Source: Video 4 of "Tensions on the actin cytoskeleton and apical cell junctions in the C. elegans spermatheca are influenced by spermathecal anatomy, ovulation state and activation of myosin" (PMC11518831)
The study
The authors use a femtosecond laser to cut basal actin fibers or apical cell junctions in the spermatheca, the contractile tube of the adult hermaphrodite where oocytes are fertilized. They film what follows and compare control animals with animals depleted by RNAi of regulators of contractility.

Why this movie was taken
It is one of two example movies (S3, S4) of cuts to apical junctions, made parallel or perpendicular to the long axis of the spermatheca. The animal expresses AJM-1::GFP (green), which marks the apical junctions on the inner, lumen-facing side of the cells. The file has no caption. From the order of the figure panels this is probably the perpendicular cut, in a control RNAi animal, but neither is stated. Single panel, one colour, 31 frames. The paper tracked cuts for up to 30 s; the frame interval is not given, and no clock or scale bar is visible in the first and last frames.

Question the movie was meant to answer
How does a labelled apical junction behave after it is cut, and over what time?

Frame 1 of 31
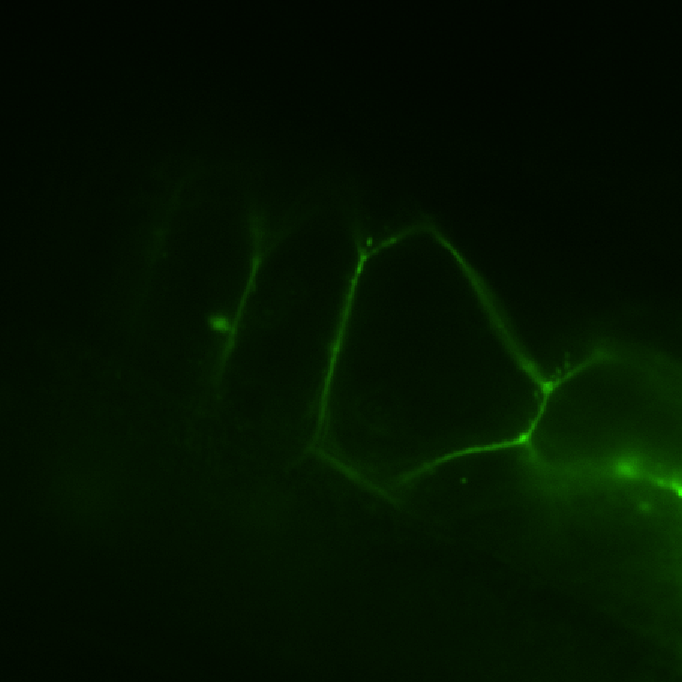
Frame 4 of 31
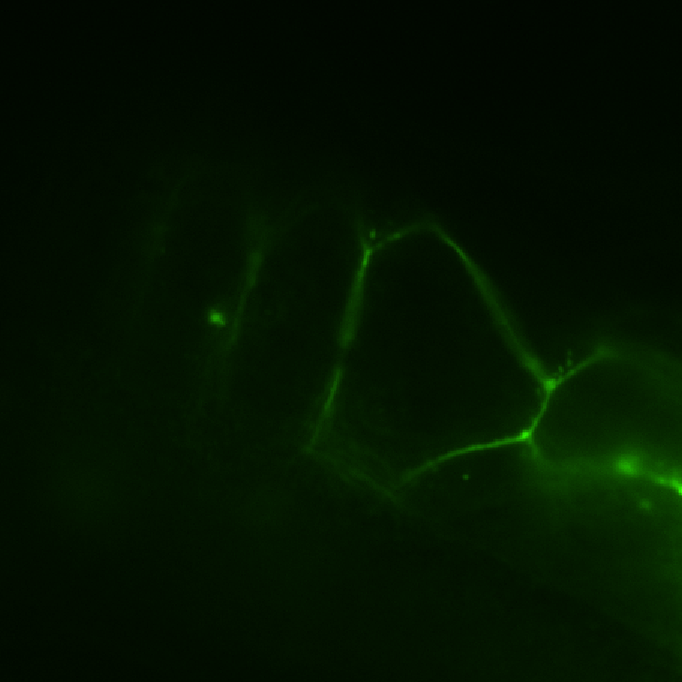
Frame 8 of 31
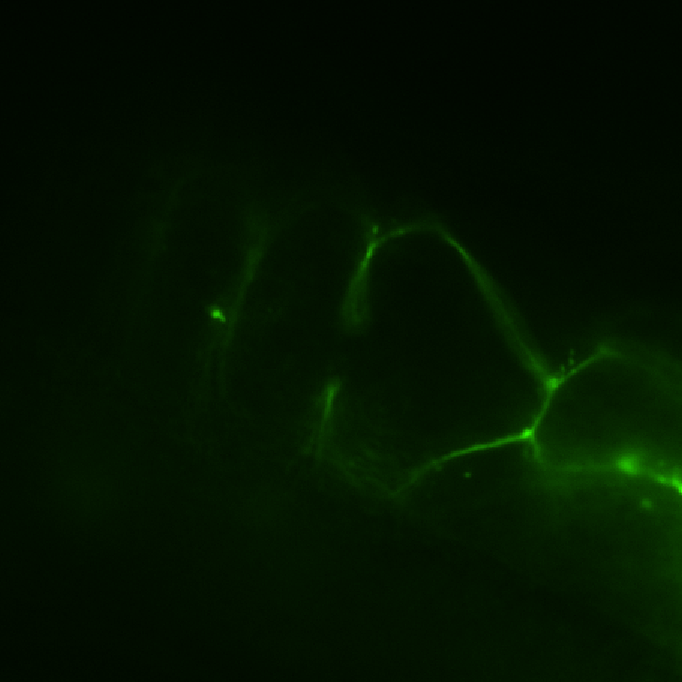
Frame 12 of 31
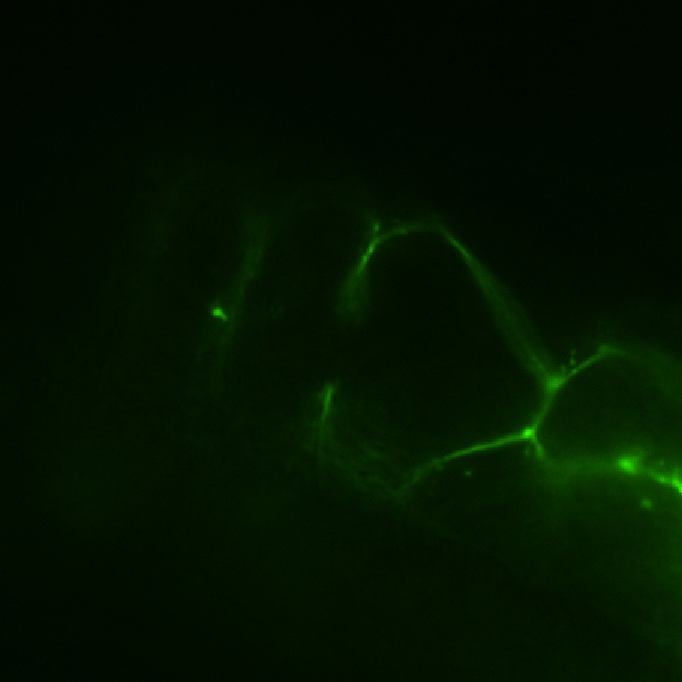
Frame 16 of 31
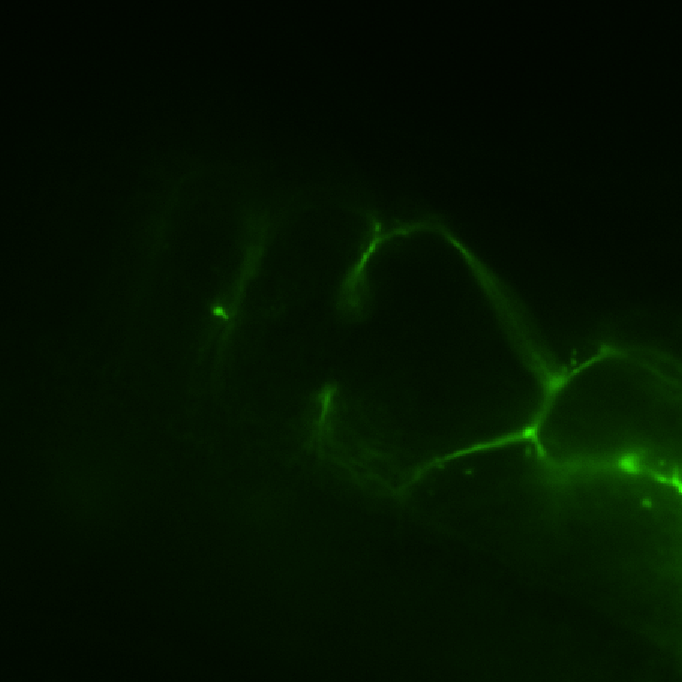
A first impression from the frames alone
The junction fails in steps: it slackens unbroken, opens a narrow bridged gap, holds for several frames, then springs open. Seen: the border broadens and bows at frame 3 with its AJM-1 line still continuous. A narrow gap with residual label appears at frame 4 and hardly changes through frame 7. At frame 8 the gap widens about two- to threefold in one frame step and the bridge disappears. A single complete cut would normally give its fastest recoil at once. Inference: the first hit may have damaged the actin or part of the depth of the junction, leaving a ligament (perhaps the more apical cadherin layer or a basal-lateral remnant) that then tore under load. Slackening before any label is lost would fit damage to the force-bearing cortex before the AJM-1 scaffold breaks. A second laser exposure at frame 7-8 is the main ordinary explanation and is not excluded.

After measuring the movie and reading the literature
A laser-cut cell junction opens in steps
In one worm, a laser-cut cell border loosened and half-opened, held by a faint remnant for about four frames, then opened fully in one frame; whether the laser was fired again or the remnant tore by itself is untested, with re-firing somewhat more likely.

What ended the hold cannot be tested from these files: there is no laser log, exposure count or second label. What follows separates what is seen in one border of one animal from what is inferred.

Seen. The apical border of a large spermathecal cell does not part in one event. In frame 3 its middle swings about 7 pixels sideways and broadens while the AJM-1 line stays continuous. Label is already 13-26% lower around the spot where the gap will open. Some of this may be label sliding along the border, since it rises just below. Either way, the claim that the border slackens before its label changes is not supported.

In frame 4 a notch opens, crossed by a faint bridge. For four frames the notch stays 24-28 pixels wide, with 25-34% of the label at its centre. The upper cell corner slows, its steps falling from 4.7 to 0.1 pixel per frame. In frame 8 the bridge vanishes, the gap becomes 60 pixels and the corner jumps 3.9 pixels. After subtraction of distant tissue motion the frame 4 and frame 8 jumps are about equal. Something still attached had carried a substantial load. Recoil is one-sided; the lower side barely moves. Splicing, drift and blended exposures do not explain the steps.

Repeats. None of three other movies shows a hold and late opening. The other junction movie, S3, opens in a single step. In S1 the lesion grows over two consecutive frames with a slightly displaced second loss, so delivery or lesion growth can span frames.

Inferred. I favour renewed or prolonged exposure (about 55%): the gap did not widen during the hold, and the Methods give neither exposure time nor number. Spontaneous rupture of the overloaded remnant remains close (about 37%). In its favour, bridge label falls from 34% to 25% over frames 5-7, although frame 4 was already 27% and the uncertainty is about 10 points. No flash or laser mark marks frame 8. At about one frame per second, a final acceleration would be missed.

In print. The paper shows this animal in Figures 5B and S3A only at 1 s and 30 s and plots only final junction retraction. Its actin plots contain some late-starting control traces. Related cutting papers, opened by keyword, treat recoil as one event in the passages read.

The value is practical. In this movie, release is split between at least two main events, so the first gap should not be used for initial recoil speed. A laser log or graded single-exposure cuts would decide the cause.

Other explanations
1. Delayed passive rupture of a load-bearing ligament after partial damage: about 37%.
- For: the remnant carried load; the jump is abrupt; bridge label falls over frames 5-7.
- Against: no gap widening in frames 4-7, vertex slowing; 0 of 3 other movies show it. At about 1 s per frame, final acceleration would be missed.
2. Slackening from cortical damage before the AJM-1 scaffold breaks, as first proposed: not supported as stated, under 10%. AJM-1 is already down about 13-26% around the target in frame 3, though part may be redistribution. F-actin and HMR-1 were not imaged.
3. The bridge is partly out-of-focus or unbleached junction at another depth: a possible component, about 30%, compatible with either account above. The upper stump is broad and fan-shaped. The frame 8 vertex jump shows something mechanical was still attached, not that the visible label was it.
4. Focus shift, drift, splice or blur makes the steps: under 5%. Tissue shifts at frame 4, but the frame 8 vertex step persists after subtracting far-field motion (-3.4 px) and no frame is repeated.
5. Bleaching without cutting in frames 3-7: rejected as sole cause; the vertex recoils at frames 3 and 4.

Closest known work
Nearest: PMC11518831 (source, opened): same animal at two time points, plus late-starting actin traces in Fig 3D. Left as new: only the description of a hold and late opening in one junction, cause unknown.
- PMC4559901 (opened by keyword): femtosecond cuts of single stress fibers, sampled every 2 s and fitted as one Kelvin-Voigt recoil; no staged rupture in the passages read.
- PMC5371431 (opened by keyword): C. elegans epidermal actin cortex cuts, one opening reaching equilibrium in under 10 s; different tissue, no delayed opening in the passages read.
- PMC6424563 (opened by keyword): Xenopus junction cuts scored by vertex separation; no stepwise rupture in the passages read.
- PMC12746075 (opened by keyword): spermatheca contractility; no severing protocol found.
Wang et al. 2022, cited for the laser, was not found. Searches showed no title or opening describing delayed rupture of a cut junction; this is a limited search.

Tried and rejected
- Field brightness as a laser clock: rises at frames 4 and 8 accompany tissue displacement, and S3 lacks one at its cut.
- Fixed-threshold gap edges missed the visible gap in frames 4-7; replaced by half-depth edges.
- Frame 3 as a blend of frames 2 and 4: rejected at mid-border; weights of 0.16-0.22 for frame 2 nearer the ends.
- A fixed narrow box at the cut site did not fall at frame 3 (43 to 46 counts) while its flanks fell (37 to 30); the border was moving through the boxes, so the width-integrated measure was used.
- Side haze at frame 8: not discriminating.
- Late second lesion in S1 and S2: only the frame 3-4 double step in S1.
- Lower-corner tracking is unreliable because texture changes; recoil rests on the upper vertex.
- "No thinning of the bridge", my earlier wording, is withdrawn.
- Not done: frame 3 focal label test in S3.

